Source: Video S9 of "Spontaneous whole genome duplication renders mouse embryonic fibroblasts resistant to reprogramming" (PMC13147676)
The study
The authors culture primary mouse embryonic fibroblasts (MEFs), follow their cell cycle and division by live imaging, and test what the kinase p38 and the protein p53 do in genome doubling and in reprogramming to pluripotent stem cells.

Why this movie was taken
It belongs to a pair comparing passage 2 MEFs with or without 12.5 µM SB203580, a p38 inhibitor. From the file order this is probably the untreated control, but the frames carry no treatment label, so this is unsure. Cells carry the FUCCI cell cycle reporter: red (mCherry-Cdt1) marks G1, green (mAG-Geminin) marks S/G2/M. Colours are overlaid on phase contrast. Single panel, Incucyte microscope, 10x objective, one image every 20 min; the printed clock runs from 0 to 28 h. Scale bar 200 µm.

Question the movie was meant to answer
How do individual MEFs progress through the cell cycle and division in this condition, and what cells result from each division?

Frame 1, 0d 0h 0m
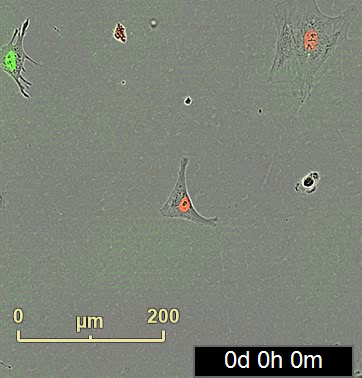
These primary fibroblasts are sparse, adherent cells that should grow, copy their DNA once, and divide into two. The FUCCI reporter follows that cycle through protein destruction: the Cdt1 fragment accumulates in G1 and is degraded once S phase begins, while the Geminin fragment builds up through S, G2 and early mitosis until APC/C destroys it around mitotic exit. A normal division should therefore end in two Cdt1-positive daughters. If a cell switches from Geminin back to Cdt1 without splitting, it has probably doubled its genome. p38 and p53 are stress-response proteins that can restrain the cycle, and the paired movies ask how p38 activity affects these outcomes; which condition this one shows is uncertain.

The cells start out of step. The central cell, polarised with three tapering corners, carries nuclear Cdt1 and so is in G1. The cell at the left edge, with branched, spiky processes, has nuclear Geminin and is somewhere in S, G2 or approaching mitosis, though it has not rounded up. The third cell is also in G1, but is far more spread and flat, with a larger nucleus and prominent nucleoli. That could reflect extra DNA, early senescence or simply strong spreading, since FUCCI reports phase, not ploidy.

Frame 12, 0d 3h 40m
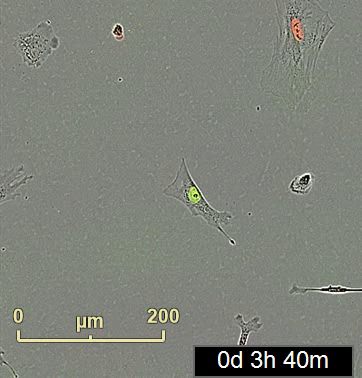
The central fibroblast has crossed from G1 into S phase. In its nucleus Geminin starts to rise over Cdt1 at about 1h 20m, the two are roughly equal by 3h 0m, and Geminin leads by 3h 40m. The overlap is expected: APC/C-Cdh1 is shut off, so Geminin builds up while the Cdt1 fragment is still being destroyed, in the original FUCCI design by SCF-Skp2 (PMC10958192). The cell keeps crawling and extending a process throughout, so S-phase entry does not stop its migration.

The left-edge cell was late in its cycle and now passes through mitosis. It still has nuclear Geminin at 2h 0m, rounds up by 2h 20m, and has lost Geminin by 2h 40m, which fits APC/C activation at mitotic exit. It then blebs and flattens as one cell without detectable Cdt1, as expected before Cdt1 reaccumulates in early G1. The sphere lies wholly inside the field with open space around it, and no sister appears, so it has probably left mitosis undivided, although a brief furrow could fall between frames. A different cell, without a visible reporter, is creeping in farther down the same edge. The large flat cell remains in G1.

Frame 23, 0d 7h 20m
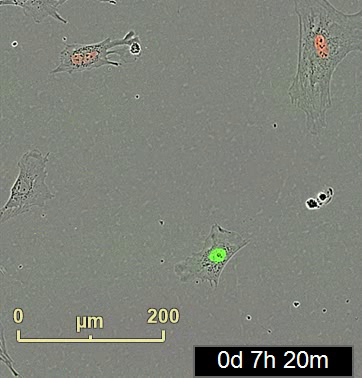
The cell that rounded at the left edge has become binucleate, so its mitosis at 2h 20m ended without lasting division. After a gap with neither reporter, Cdt1 returns faintly from about 4h 20m, clearly marks two adjacent nuclei by 5h 0m, and keeps rising to 7h 20m. Both nuclei stay within one continuous outline as the cell elongates and crawls from the edge into the upper left. Rising Cdt1 without Geminin fits early G1. Two nuclei sharing a cytoplasm most simply mean that chromosomes separated but cytokinesis failed, or that the daughters re-fused between frames, leaving the cell with a doubled genome. Closely overlapped daughters are not fully excluded, but the nuclei travel together.

The central fibroblast has completed its reporter switch: Cdt1 is gone by about 4h 20m and nuclear Geminin strengthens overall, consistent with progress through S phase while it migrates and reshapes. The unlabelled cell lower on the left edge spreads into view with neither Cdt1 nor Geminin in its nucleus, so it may not express the reporter. The large flat cell remains in G1.

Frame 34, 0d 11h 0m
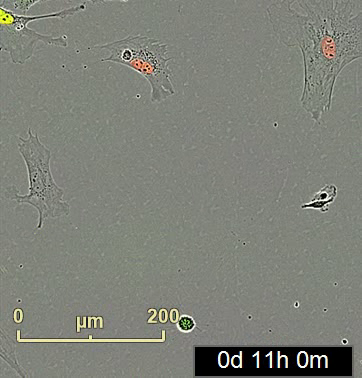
The central fibroblast is probably entering mitosis. It keeps crawling with strong nuclear Geminin until at least 10h 20m, is a compact, spiky body by 10h 40m, and by 11h 0m has pulled in its processes and become a refractile sphere. Actomyosin contraction and loosened adhesions usually drive such rounding. Geminin is now dimmer and patchy across the sphere instead of filling a sharp nucleus, as expected if the nuclear envelope has broken down before APC/C finishes destroying the reporter. Counted from the first rise of Geminin, S plus G2 would have taken roughly nine and a half hours. Rounding before death can look similar, so the outcome must decide.

A fibroblast entering at the upper-left edge is crossing G1/S: Geminin rises over persistent Cdt1 between 8h 40m and 11h.

The binucleate cell's paired nuclei travel together, both Cdt1-positive and brightening, which strengthens the shared-cytoplasm reading and places the cell still in G1 more than eight hours after its mitosis. The unlabelled cell near the left edge still shows neither reporter, making absent or weak expression likelier than a cell cycle gap. The large flat cell remains in G1, so prolonged arrest is possible.

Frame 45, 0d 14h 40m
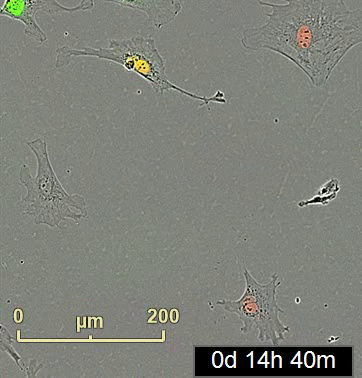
The central fibroblast has left mitosis without splitting, the second failed division so far, which rules out the earlier alternative of death. It was a Geminin-positive sphere at 11h, has lost Geminin by 11h 20m, and by 11h 40m a single cell is respreading, with no sister in the open space around it. Cdt1 returns faintly by about 12h 20m, and by 13h 20m it marks two adjacent nuclei in one outline. Such a quick exit after rounding, with paired nuclei, favours chromosome separation with failed or reversed cytokinesis over slippage from a long arrest, though no furrow is resolved.

The older binucleate cell is now entering S phase: Geminin rises over Cdt1 from about 13h 20m, in step in both nuclei, as a shared cytoplasm predicts. Its G1 lasted about ten and a half hours from its own failed mitosis. If it is tetraploid, p53-linked arrest has not held it in G1.

The upper-left cell has lost Cdt1 and continues through S/G2, and another Geminin-positive cell shows at the top edge. The large flat cell stays in G1, and the unlabelled cell remains without detectable reporter.

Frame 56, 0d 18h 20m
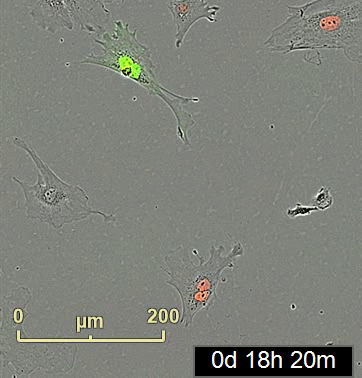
The central fibroblast's failed division is now confirmed as a binucleate cell: two similar-sized nuclei, both clearly Cdt1-positive, sit side by side in one outline and turn together as the cell crawls and reshapes. This supports chromosome segregation without lasting cytokinesis. Cdt1 strengthens with no Geminin, placing the cell in G1 about seven hours after mitotic exit, too early to call arrest.

The older binucleate cell has gone further. Its nuclei pass in step from both reporters to mainly Geminin by about 18h, so Cdt1 destruction is nearly complete and the cell is probably replicating a doubled genome. Binucleation has therefore not blocked S-phase entry here, although a later checkpoint could still act.

At the top edge, the Geminin-positive cell goes through mitosis. It is spread with nuclear Geminin at 16h 0m; by 16h 20m it has contracted, leaving a fan of fine fibres, with Geminin throughout the body; by 16h 40m it is a blebbing, refractile mass without Geminin. It respreads at the edge with one faint Cdt1-positive nucleus in view by 17h 40m. Part of it leaves the field at 17h, so a sister could lie outside. The large flat cell remains in G1, and the unlabelled cell remains reporter-negative.

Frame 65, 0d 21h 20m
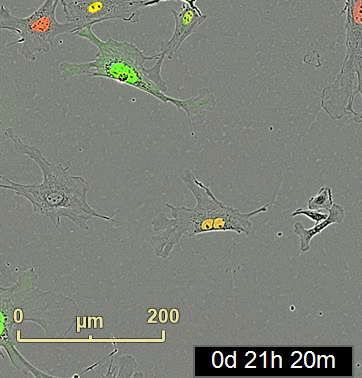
The central binucleate fibroblast is now entering S phase, so its failed division has not stopped the cycle. Both nuclei are dominated by Cdt1 until about 20h 20m. Geminin is building up in them by 20h 40m, and the two reporters are close to equal by 21h 20m. The nuclei switch in step, as expected when they share cytoplasmic cyclin/CDK activity. G1 lasted roughly nine hours after mitotic exit, a little less than the ten and a half hours of the older binucleate cell. With two such cells now past G1/S, any p53-linked block to tetraploid cells is not acting in G1 here, or is too weak. In MEFs forced to fail cytokinesis with drugs, a p53- and p21-dependent G1 arrest was seen, but it was attributed to damage from the treatment (PMC554097).

The older binucleate cell remains Geminin-positive, in S/G2, and is still crawling without rounding.

The small top-edge cell also crosses G1/S, with Geminin rising by about 20h 20m. It left mitosis at about 16h 40m, so its G1 lasted only about three and a half hours, much shorter than in the binucleate cells. Of two neighbours at the upper left, one is in G1 and the other carries both reporters. A large fibroblast with strongly nuclear Geminin enters at the lower left. The large flat cell keeps Cdt1 as it moves toward the edge of the field, strengthening the case for arrest.

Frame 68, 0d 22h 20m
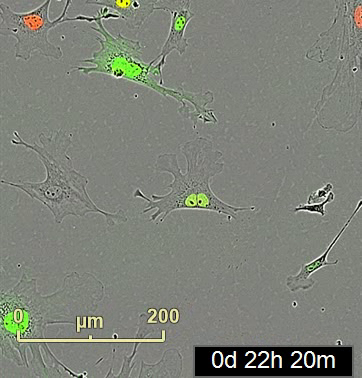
The central binucleate fibroblast is now moving through the G1/S switch as one unit: the reporter balance in both nuclei shifts steadily from roughly equal at 21h 20m to mostly Geminin, with a little Cdt1 left, at 22h 20m. Steady Geminin accumulation with Cdt1 destruction fits APC/C-Cdh1 switching off and S-phase ligase activity switching on, and the matching pace again points to shared cytoplasmic regulators. Replication is probably under way in both nuclei, though FUCCI does not measure DNA synthesis. Meanwhile the cell replaces a thin, retracting process with a broad lamellipodium by 22h, so this transition does not interrupt actin-driven protrusion.

The small top-edge cell also loses its remaining Cdt1. The two strongly Geminin-positive cells remain spread, with no sign of mitotic entry. Near the right side, a slender, weakly Geminin-positive cell pulls away from a small cluster, trailing a long tail, so it is probably past G1. The large flat cell still has Cdt1 and is extending a thin lamella; its prolonged G1 does not mean immobility.

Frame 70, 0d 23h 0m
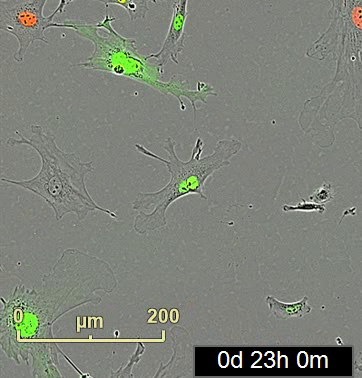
The central binucleate fibroblast has almost finished its G1/S reporter switch: its nuclei retain only a trace of Cdt1 at 23h 0m, about two and a half hours after Geminin began rising, so it is probably in S phase. One nucleus looks dimmer and slightly ahead in losing Cdt1 at 22h 40m, but the two nearly match by 23h. The partly overlapping nuclei could create that difference, so it hardly weakens the shared-cytoplasm reading. Over the same interval the cell retracts its broad lamella into thin processes and extends new lamellae at opposite ends, so it repolarises while probably replicating.

The slender Geminin-positive cell releases its long tail between 22h 40m and 23h and recoils into a compact crescent, probably leaving a membrane fragment where the tip was anchored. Actomyosin tension overcoming rear adhesion would explain this better than mitotic rounding, because it stays spread with nuclear Geminin.

The two strongly Geminin-positive cells still have not rounded.

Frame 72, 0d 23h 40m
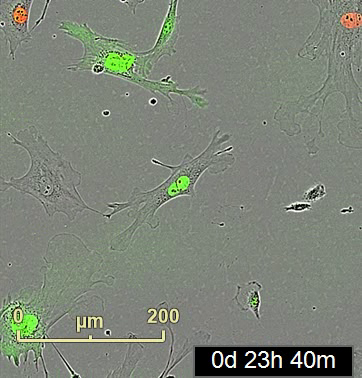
The central binucleate fibroblast has finished its G1/S switch: by 23h 20m both nuclei carry Geminin without visible Cdt1, as expected once Cdt1 destruction outpaces synthesis. Their nucleoli and outlines remain distinct, so the doubled nuclear content continues as two nuclei through S phase. The cell also draws out along one axis, with lamellae at both ends pulling against each other, and one new protrusion reaches the process of the reporter-negative cell. Nothing yet shows whether that contact redirects it.

The small Geminin-positive cell turns its recoil into migration, forming a broad lamella by 23h 20m and moving roughly 40 µm in 40 minutes. Losing the rear anchor probably let it repolarise.

The two strongly Geminin-positive cells remain spread. The lower-left one pulls part of its margin back to spikes, but its broad lamella persists, so mitotic entry cannot be called. Background haze rises at 23h 40m, so slight Geminin changes are unreliable.

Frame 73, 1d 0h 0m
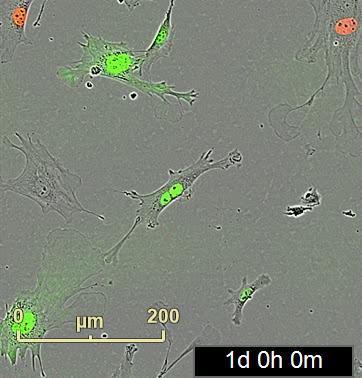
The binucleate fibroblast stays in S/G2 while its protrusions change sharply. Both nuclei keep Geminin without visible Cdt1 and move together, lying more clearly end to end along the cell's axis. Within 20 minutes its broad rear lamella collapses to a thin strand, its front narrows to a ruffled tip, and the process touching the reporter-negative cell pulls back, reopening a gap. Contact inhibition of locomotion could explain that separation, but retraction at both untouched ends makes a wider rise in contractility, or ordinary lamella turnover, just as likely.

The upper Geminin-positive cell also draws back from its Geminin-positive neighbour, leaving fine strands between them, and extends new lamellae on its free sides. Both strongly Geminin-positive cells remain spread, so neither is rounding for mitosis. The small Geminin-positive cell swaps its fan for a narrow, branched form with a new leading lobe, so its polarity is still unstable. The large flat cell keeps Cdt1.

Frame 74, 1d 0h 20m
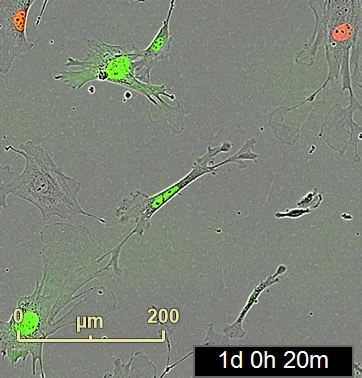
The binucleate fibroblast stays in S/G2 while its body pulls into a narrow spindle, and its nuclei deform with it. Both keep Geminin without visible Cdt1, but change from rounded ovals to slimmer ellipses lined up end to end. Probably tension along the axis and actin bundles flanking the nuclei squeeze them sideways. Its front forks into two protrusions, while a ruffled lamella replaces the rear spikes, so the last retraction was turnover rather than lasting contraction.

The small Geminin-positive cell also stretches, from roughly 75 to 115 µm, with spread tips pulling in opposite directions. Its nucleus narrows, so its dimmer signal need not mean Geminin loss.

The upper Geminin-positive cell draws in its long process, leaving spikes, while a thin lamella advances beside them. Its neighbour spreads a lamella back against it, so their separation was brief. Neither strongly Geminin-positive cell is rounding, and the large flat cell keeps Cdt1.

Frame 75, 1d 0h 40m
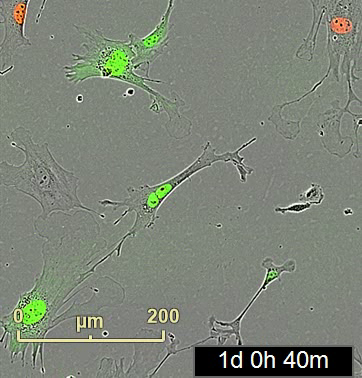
The binucleate fibroblast stays in S/G2, and its nuclei recover from the squeeze. As the surrounding body widens, both slim ellipses become plumper ovals pressed end to end, still carrying Geminin without visible Cdt1. Recovery within 20 minutes supports elastic deformation by cell tension. Its ruffled rear lamella withdraws, leaving spikes, while the tail straightens against the lower-left cell's lamella, as if pulled taut, though adhesion between them is not shown.

The small Geminin-positive cell resolves its tug-of-war: its nucleus moves roughly 40 µm into the end that spreads a two-lobed lamella, leaving a long, thin tail. Probably actomyosin pulls the nucleus forward faster than rear adhesions release. The rounder nucleus is also bright again, so the earlier dimming was not lasting Geminin loss.

The lower-left cell's lamella advances to the reporter-negative cell's margin without visible recoil yet. Neither strongly Geminin-positive cell is rounding, and the large flat cell keeps Cdt1.

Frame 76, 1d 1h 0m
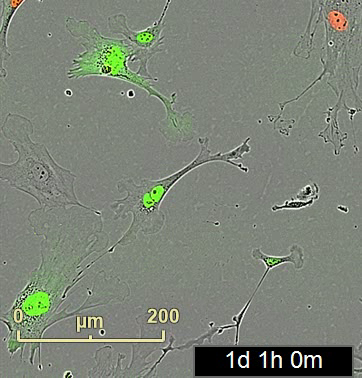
The binucleate fibroblast stays in S/G2 and turns over its rear protrusions again: within 20 minutes the spikes beside its nuclei give way to thin lamellae on both flanks, while the tail thins into a beaded strand along the lower-left cell. Probably adhesions hold the tail as cytoplasm drains toward the body, though the strand has not released. Both nuclei keep Geminin without visible Cdt1 and remain distinct, now overlapping more closely.

The reporter-negative cell enlarges a lamella on the side facing away from the lower-left cell's advancing margin. That would fit contact-induced repolarisation, but this lamella had already begun and its contacted side has not recoiled.

The small Geminin-positive cell moves its nucleus roughly 15–20 µm forward, but its two lobes spread in opposite directions with the tail still attached, so a new tug-of-war begins. The large flat cell keeps Cdt1 as its distal lamellae collapse into ragged remnants. Neither strongly Geminin-positive cell is rounding.

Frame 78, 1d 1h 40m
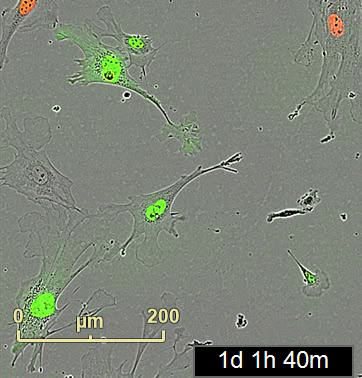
The binucleate fibroblast frees its rear while staying in S/G2. By 1h 20m the beaded tail strand has parted from the lower-left cell, and by 1h 40m the remaining stump has shortened to a dense tip, as expected when tension breaks a drained process or its last adhesions. The cell also extends a process toward the reporter-negative cell, which broadens into a lamella, while another lamella spreads from its rear flank. Both nuclei keep Geminin without visible Cdt1.

The small Geminin-positive cell also loses its long tail by 1h 20m. Its body moves roughly 30 µm, then about 45 µm in the next 20 minutes as its competing lobes become one leading fan opposite a short tail. Rear release probably relieved the drag and let one front dominate.

The large flat cell keeps Cdt1 while retracting distal processes, apparently leaving a fragment behind. The lower-left cell's side lamella shrinks, but neither strongly Geminin-positive cell rounds, so there is still no sign of mitotic entry.

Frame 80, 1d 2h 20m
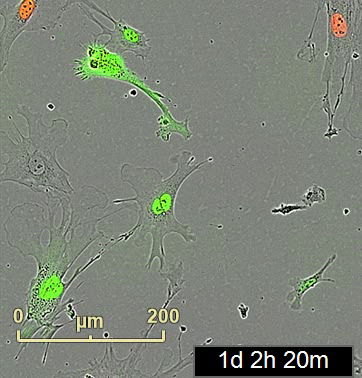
The upper Geminin-positive cell is probably entering mitosis. Between 2h 0m and 2h 20m it pulls in its broad lamella, leaving a short fringe of spikes around a compact body, and Geminin, until then concentrated in the nucleus, fills the body and long process with no clear nuclear edge. Nuclear envelope breakdown would release Geminin this way, while actomyosin contraction rounds the cell. Thickening alone could brighten the cytoplasm, and the process has not retracted, so mitosis is not yet certain.

The binucleate fibroblast keeps Geminin in both nuclei and remains spread in S/G2. A dark strand reconnects it with the lower-left cell by 2h 0m, then becomes beaded, so my earlier rear release did not last; this may be contact between processes rather than shared cytoplasm. Its long front becomes a shorter, broader one.

The small Geminin-positive cell replaces its fan with opposing processes. Its nuclear signal dims, but earlier dimming reversed. The lower-left cell expands its lamellae without rounding.

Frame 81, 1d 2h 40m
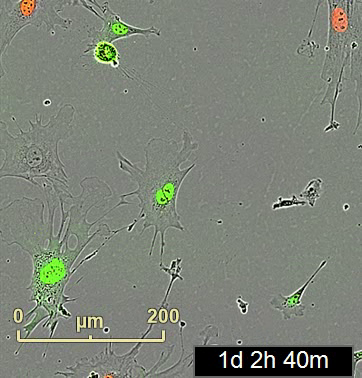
The upper Geminin-positive cell has rounded up, making mitotic entry much likelier. This is the older binucleate fibroblast, followed without a break since its failed mitosis, so an already doubled cell now attempts a second division, about 13 hours after its Geminin began to rise. Within 20 minutes it has drawn in its roughly 150 µm process and become a refractile sphere about 35 µm across. Fine strands still trace the old process. These are probably retraction fibres, which in other cultured cells keep rounded mitotic cells anchored and help orient the spindle. Geminin remains bright and mottled across the sphere, without a nuclear edge, so APC/C has probably not yet destroyed it and the cell is likely before anaphase. No furrow is visible, and the small bulge at the old process base could be an unfinished retraction or a bleb, so death is not excluded.

The central binucleate fibroblast and lower-left cell keep sharply nuclear Geminin and stay spread, so neither is entering mitosis. The small Geminin-positive cell regains a fan opposite a long tail, with Geminin still in its nucleus. The large flat cell keeps Cdt1.

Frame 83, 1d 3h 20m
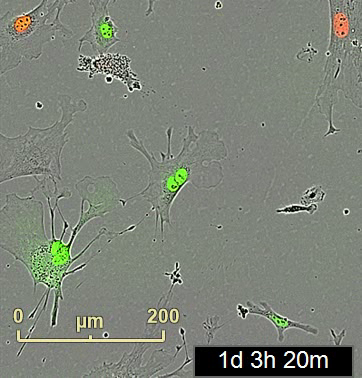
The upper Geminin-positive cell has lost Geminin within 20 minutes and is probably leaving mitosis. By 3h 0m the sphere has become a two-lobed, violently blebbing mass, and by 3h 20m a coarsely granular patch about 85 µm long. APC/C destruction of Geminin, a blebbing cortex and respreading would explain this, and the same cell looked alike after its first mitosis, as did the central fibroblast after 11h. Death with membrane rupture would also lose the reporter, and the scattered fragments, with no clear nucleus or smooth lamella yet, keep it possible. Separate daughters are not resolved, so I cannot call division or its failure.

The lower-left cell draws its margins into taut strands, and its Geminin-positive nucleus, a single smooth oval through 3h 0m, folds into two overlapping lobes by 3h 20m. Contraction around one large nucleus explains that better than two nuclei.

The central binucleate fibroblast stays in S/G2, shifting its nuclei toward a new lamella opposite the thinning, beaded strand. The small Geminin-positive cell loses its tail by 3h 0m, then elongates with opposing processes.

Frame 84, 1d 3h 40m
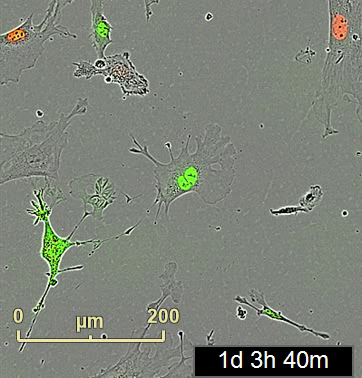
The lower-left cell is probably entering mitosis. Within 20 minutes it collapses its broad lamella into a compact, bright-edged body, and Geminin spreads from the nucleus through the whole cell, with no nuclear edge left. Nuclear envelope breakdown with actomyosin contraction fits, and the upper cell looked similar at 2h 20m before it rounded. This cell is still angular, held by taut strands to crumpled lamella remnants, so rounding is incomplete. The nuclear folding at 3h 20m was probably an early sign of this contraction.

The upper cell is exiting mitosis alive. Its granular patch spreads to roughly 100 µm with a clearer ruffled margin, and a faint Cdt1 signal appears in its larger lobe, fitting early G1. Its lobes remain connected and only this one carries Cdt1, so two daughters are not resolved.

The central binucleate fibroblast keeps Geminin in both nuclei and broadens its leading lamella, still in S/G2. The small Geminin-positive cell stretches into a thin spindle.

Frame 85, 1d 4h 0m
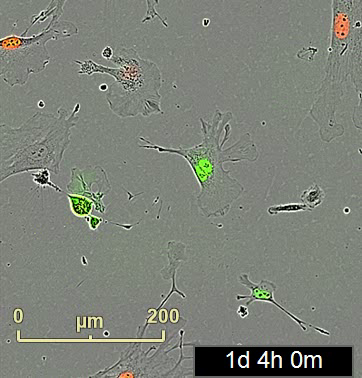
The upper cell has survived its second mitosis and again seems to have left it undivided. Its granular patch has respread into a smooth lamella, and Cdt1 keeps rising in one central patch, as expected in early G1. It remains one connected outline with no separate sister in view, and the small lobe joined to it by a stalk carries no Cdt1, so that lobe is more likely a process than a daughter. Its nuclei are not yet resolved, so failed cytokinesis and slippage both remain possible. If both rounds of replication were complete, this cell would now hold four times its original G1 DNA, which FUCCI cannot measure.

The lower-left cell has completed most of its rounding. It releases its lower tail and recoils roughly 65 µm toward its remaining anchors, becoming a refractile body about 35 µm across. Geminin stays bright and mottled throughout, so APC/C has probably not cleared it. The small Geminin-positive lobe beside it is more likely a bleb or unfinished retraction than a daughter, and the clock ends before its outcome.

The central binucleate fibroblast loses its rear contact and shifts away, with Geminin still in both nuclei. It has not reached its next mitosis. The small Geminin-positive cell's body broadens again.

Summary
These fibroblasts cycle through timed protein destruction: Cdt1 marks G1, and Geminin marks S through early mitosis. The cycle can run on even when division fails. The left-edge cell, Geminin-positive at the start, rounded at 2h 20m, lost Geminin by 2h 40m, and respread as one cell whose two nuclei gained Cdt1 by 5h. It entered S phase from about 13h 20m, rounded again at 26h 40m, lost Geminin by 27h, and respread by 28h with rising Cdt1 and no visible sister: apparently two failed divisions in one cell.

The central fibroblast began in G1, raised Geminin from about 1h 20m, and kept crawling until it rounded at 11h. By 11h 40m it respread as one cell without Geminin, and by 18h 20m it clearly held two Cdt1-positive nuclei. These entered S phase in step from about 20h 40m, as expected in shared cytoplasm, and were still Geminin-positive at 28h. The lower-left cell was still rounding at 28h. The large flat cell kept Cdt1 whenever its nucleus was visible, consistent with prolonged G1 or arrest.

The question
The movie answers this for a few cells. Three mitotic exits were followed within the field, in two cells (2h 20m to 5h, 11h to 13h 20m, 26h 40m to 28h), and none gave two separate daughters. The first two left one binucleate cell each; the third left one connected cell with unresolved nuclei. This strongly indicates genome doubling, probably by failed cytokinesis, though no furrow was resolved and DNA was not measured. A top-edge cell also left mitosis at about 16h 40m, but a sister could lie outside the field, and the lower-left outcome is missing. In the paired movie, imaged at the same interval, rounded cells do give two separate Cdt1-positive daughters, so such divisions are visible with this method. With few cells and uncertain treatment, the movies cannot give a failure rate or show what p38 does.

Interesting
S/G2 may lengthen after doubling. The central cell took about 9.5 h from Geminin rise to rounding in its first cycle, whereas the left-edge cell, once binucleate, took about 13 h. In human cells, the first S phase after tetraploidisation suffers a protein shortage and DNA damage (PMC8986533), which could slow it. Confidence is low, because it compares two cells. PCNA imaging and γH2AX staining would test it.

G1 may also lengthen after a failed division. It lasted about 9 and 10.5 h in the two binucleate cells, but only about 3.5 h in the top-edge cell after its mitosis. A p53–p21 delay too weak to arrest could explain this. Confidence is low, since the top-edge cell's division was not seen in full. Imaging p21 in cells with known outcomes would test it.

The same cell seems to have failed to divide twice. Extra centrosomes, or a lasting defect in its cytokinesis machinery, could make failure recur. Blebbing during exit is not a sign of failure by itself, because dividing cells in the paired movie also bleb. Confidence is moderate for the second failure and low for the cause. Faster imaging of chromosomes, centrosomes and myosin would test it.

